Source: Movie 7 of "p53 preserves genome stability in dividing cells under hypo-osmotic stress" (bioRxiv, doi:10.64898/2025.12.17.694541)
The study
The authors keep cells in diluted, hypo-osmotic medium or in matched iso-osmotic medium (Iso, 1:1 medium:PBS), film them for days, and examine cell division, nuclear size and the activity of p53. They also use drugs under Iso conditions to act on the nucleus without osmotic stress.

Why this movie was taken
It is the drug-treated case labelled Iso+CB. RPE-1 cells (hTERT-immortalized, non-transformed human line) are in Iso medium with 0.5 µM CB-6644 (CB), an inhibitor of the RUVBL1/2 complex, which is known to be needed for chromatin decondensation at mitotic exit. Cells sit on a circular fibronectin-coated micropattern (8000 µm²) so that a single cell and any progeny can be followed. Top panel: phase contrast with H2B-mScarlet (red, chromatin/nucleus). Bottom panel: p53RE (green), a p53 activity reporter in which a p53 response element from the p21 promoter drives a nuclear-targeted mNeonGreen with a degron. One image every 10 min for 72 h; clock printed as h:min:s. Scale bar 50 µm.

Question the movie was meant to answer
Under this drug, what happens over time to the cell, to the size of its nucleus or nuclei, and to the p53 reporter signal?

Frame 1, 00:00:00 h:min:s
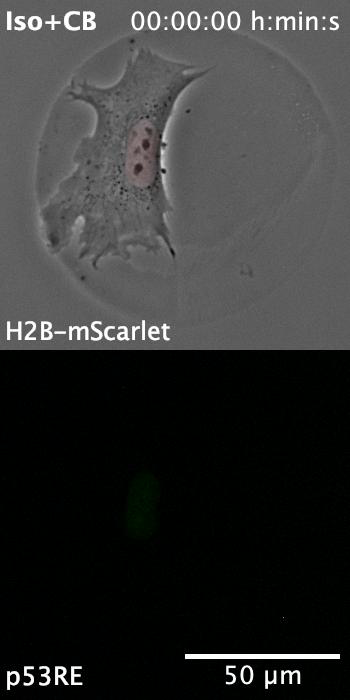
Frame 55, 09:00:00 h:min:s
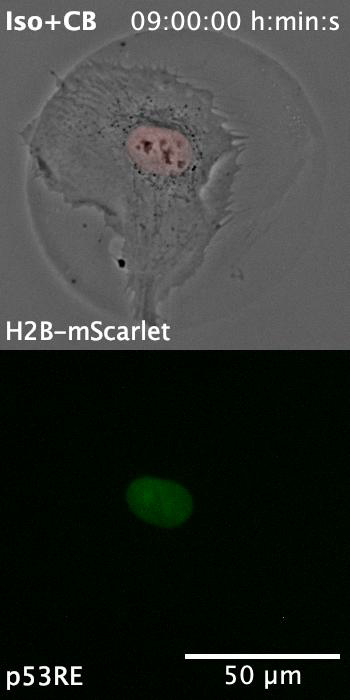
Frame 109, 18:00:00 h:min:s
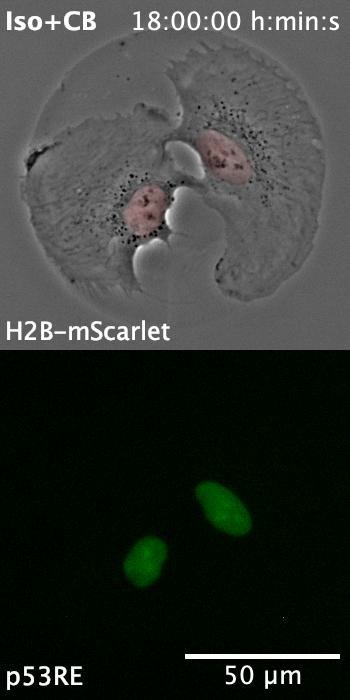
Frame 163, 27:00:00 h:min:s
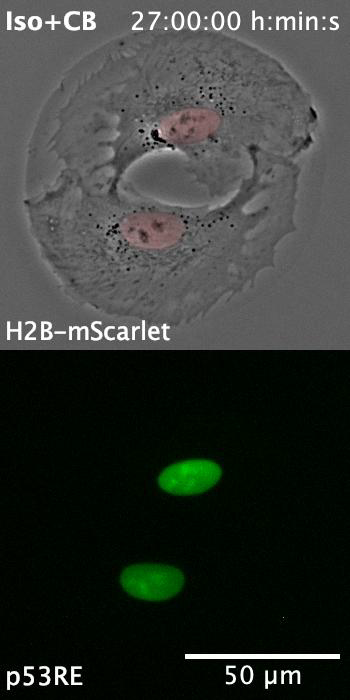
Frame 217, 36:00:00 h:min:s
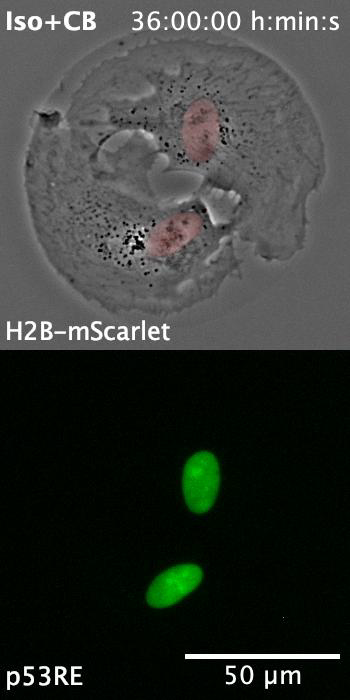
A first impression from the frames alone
P53 output rises before the division, yet the mother still completes mitosis. The reporter roughly doubles relative to H2B-mScarlet by 9 h, and the mother then divides rapidly, with envelope breakdown at 12.10 and anaphase by 12.30. A failed decondensation at that exit cannot start the rise. Other sources include transcription, snoRNP or ribosome defects, chromatin remodelling, replication stress, or an earlier division (inference). Both daughters then fail to divide, so a p53 level tolerated by the mother may be carried into the daughters' G1 and bias them to arrest. Inherited p53/p21 biasing daughter quiescence is known from other cells. It separates sensing in the mother from arrest in the daughters.

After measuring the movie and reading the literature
Stress reporter climbs before drugged cell divides
In the one filmed cell given the chromatin drug CB-6644, a p53 stress reporter about doubled before the cell divided normally, so in this cell the rise began before the division step the drug was meant to disturb; whether the drug or p53 caused it is untested.

What cannot be decided comes first. There is one CB movie with one mother, so neither drug nor p53 can be shown as the cause, and inheritance by the daughters cannot be tested. My sensitivity test for the dim Iso control failed to run.

The movie was made to ask whether blocking chromatin decondensation at mitotic exit keeps daughter nuclei small and so turns on p53. The first reader noticed the reporter rising before the only filmed division. In this cell (1 of 1) that holds. The lamp flickers strongly for ten hours, so I compared reporter with H2B-mScarlet in the same nucleus and compared frames of equal background. The ratio went from 1.01 in the first two hours to 1.85 at nine hours and 1.98 just before mitosis. At matched background, green rose 2.7-fold against 1.4-fold for H2B. Most of the rise falls between 7 and 9 h. Projected nuclear area increased meanwhile, so shrinkage, the paper's mechanism in daughters, does not fit this mother. Mitosis was fast and looked normal.

Several measurements speak against a drug-specific reading. The importazole mother, without CB, also rises, 1.6-fold (1 of 3 other mothers); only the Iso and Hypo mothers are flat. In the Hypo movies, with partly clipped backgrounds, the same ratio swings with the lamp by up to about 1.6-fold, though the CB background is barely clipped. Cells lacking p53 have as much baseline reporter as wild type. The daughters' ratio rose from about 2 to about 5 after division and the sisters diverged, so most of their signal was new rather than inherited.

What survives is time order: the filmed mitotic exit did not start this cell's rise.

The paper does not report this. Figure 7D scales 53 CB mothers to their last 30 minutes and starts three hours before nuclear reformation, so a rise that has levelled off disappears. Start-aligned mothers are plotted only for Hypo.

The ingredients are known. RUVBL1/2 inhibitors upregulate the TP53 pathway in cancer lines; RPE-1 mothers pass p53-dependent p21 from G2 to daughters; glucose-starved RPE-1 mothers divide and give quiescent daughters. Only the timing against the first mitosis in this drug was not found.

The value is a caution about a control. If the rise repeats across the authors' 53 mothers and not their 65 Iso mothers, CB-6644 would raise p53 output before the nuclear-size defect it was used to create. Replotting existing data would decide it.

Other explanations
1. Ordinary cell-to-cell or cell-cycle variation in p53RE, endogenous replication damage raising p53 output in mother G2, or recovery from seeding and medium change (about 40%). For: the undrugged-by-CB IPZ mother also rises before mitosis; RPE-1 cells without any drug accumulate p53-dependent p21 in mother G2 (PMC5364389); several Iso cells become bright late in Movie 4. Against: the Iso and Hypo mothers, one each, are flat.
2. p53-independent reporter transcription or reporter stabilisation (about 10%). For: p53-null baseline equals wild type. Against: nothing in the movie; it needs a p53-null control.
3. Lamp, focus or display artefact (about 4%). For: strong flicker; an H2B channel that itself drifts; lamp-linked ratio swings of up to about 1.6x in the partly clipped Hypo movies. Against: CB background is barely clipped; at matched background green rises 2.7x and H2B 1.4x; the level holds after the lamp steadies.
4. Concentration by nuclear shrinkage, the paper's mechanism, in this mother (about 1%). Against: projected area grows and total reporter rises more than the mean. Volume was not measured.

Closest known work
Nearest for the drug: PMC11354775 (opened): CB-6644 in myeloma; its discussion says TP53-pathway upregulation by RUVBL1/2 inhibition occurs in melanoma A375, NSCLC and myeloma cells but not macrophages. Same: drug and p53 output. Differs: bulk cancer cells, not timed against mitosis.
Nearest for the logic: PMC10359942 (opened): RPE-1 mothers losing glucose in G1 finish the cycle, build up p21 in G2/M and give quiescent daughters. Differs: stress and reporter.
PMC5364389 (opened): RPE-1; p53-dependent p21 accumulates in mother G2, is not degraded in mitosis and correlates with daughter G1 p21 (R=0.75). Differs: no drug, endogenous p21.
PMC6147888 (opened): depleting BRD8 of p400/Tip60 induces p53-dependent p21 in HCT116. Not a RUVBL inhibitor, not timed.
PMC5573869 and PMC4428354 (reviews, not opened): RUVBL1/2 roles outside mitotic exit.
LEFT AS NEW: only the timing, in one cell, of a reporter rise before the first mitosis in a RUVBL1/2 inhibitor. Not found in 6 searches, a limited test.

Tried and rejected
Fixed-threshold masks rejected because mask area tracked the lamp (940 to 1,800 px); replaced by peak-relative masks. Raw green rejected because of flicker. H2B alone is an imperfect lamp control because H2B-mScarlet itself accumulates (clear in Hypo), so a background-matched comparison was added; real H2B growth would make the ratio conservative. The early IPZ rise (0.06 to 0.21) was discounted because about half or more of background pixels are clipped then; only the later 0.21 to 0.34 rise at steady background is kept. The bootstrap for the other movies and the injected-signal test of Iso sensitivity failed with a script error and were not rerun because the call budget was spent. Absolute brightness was not compared between movies because display scaling is unknown.

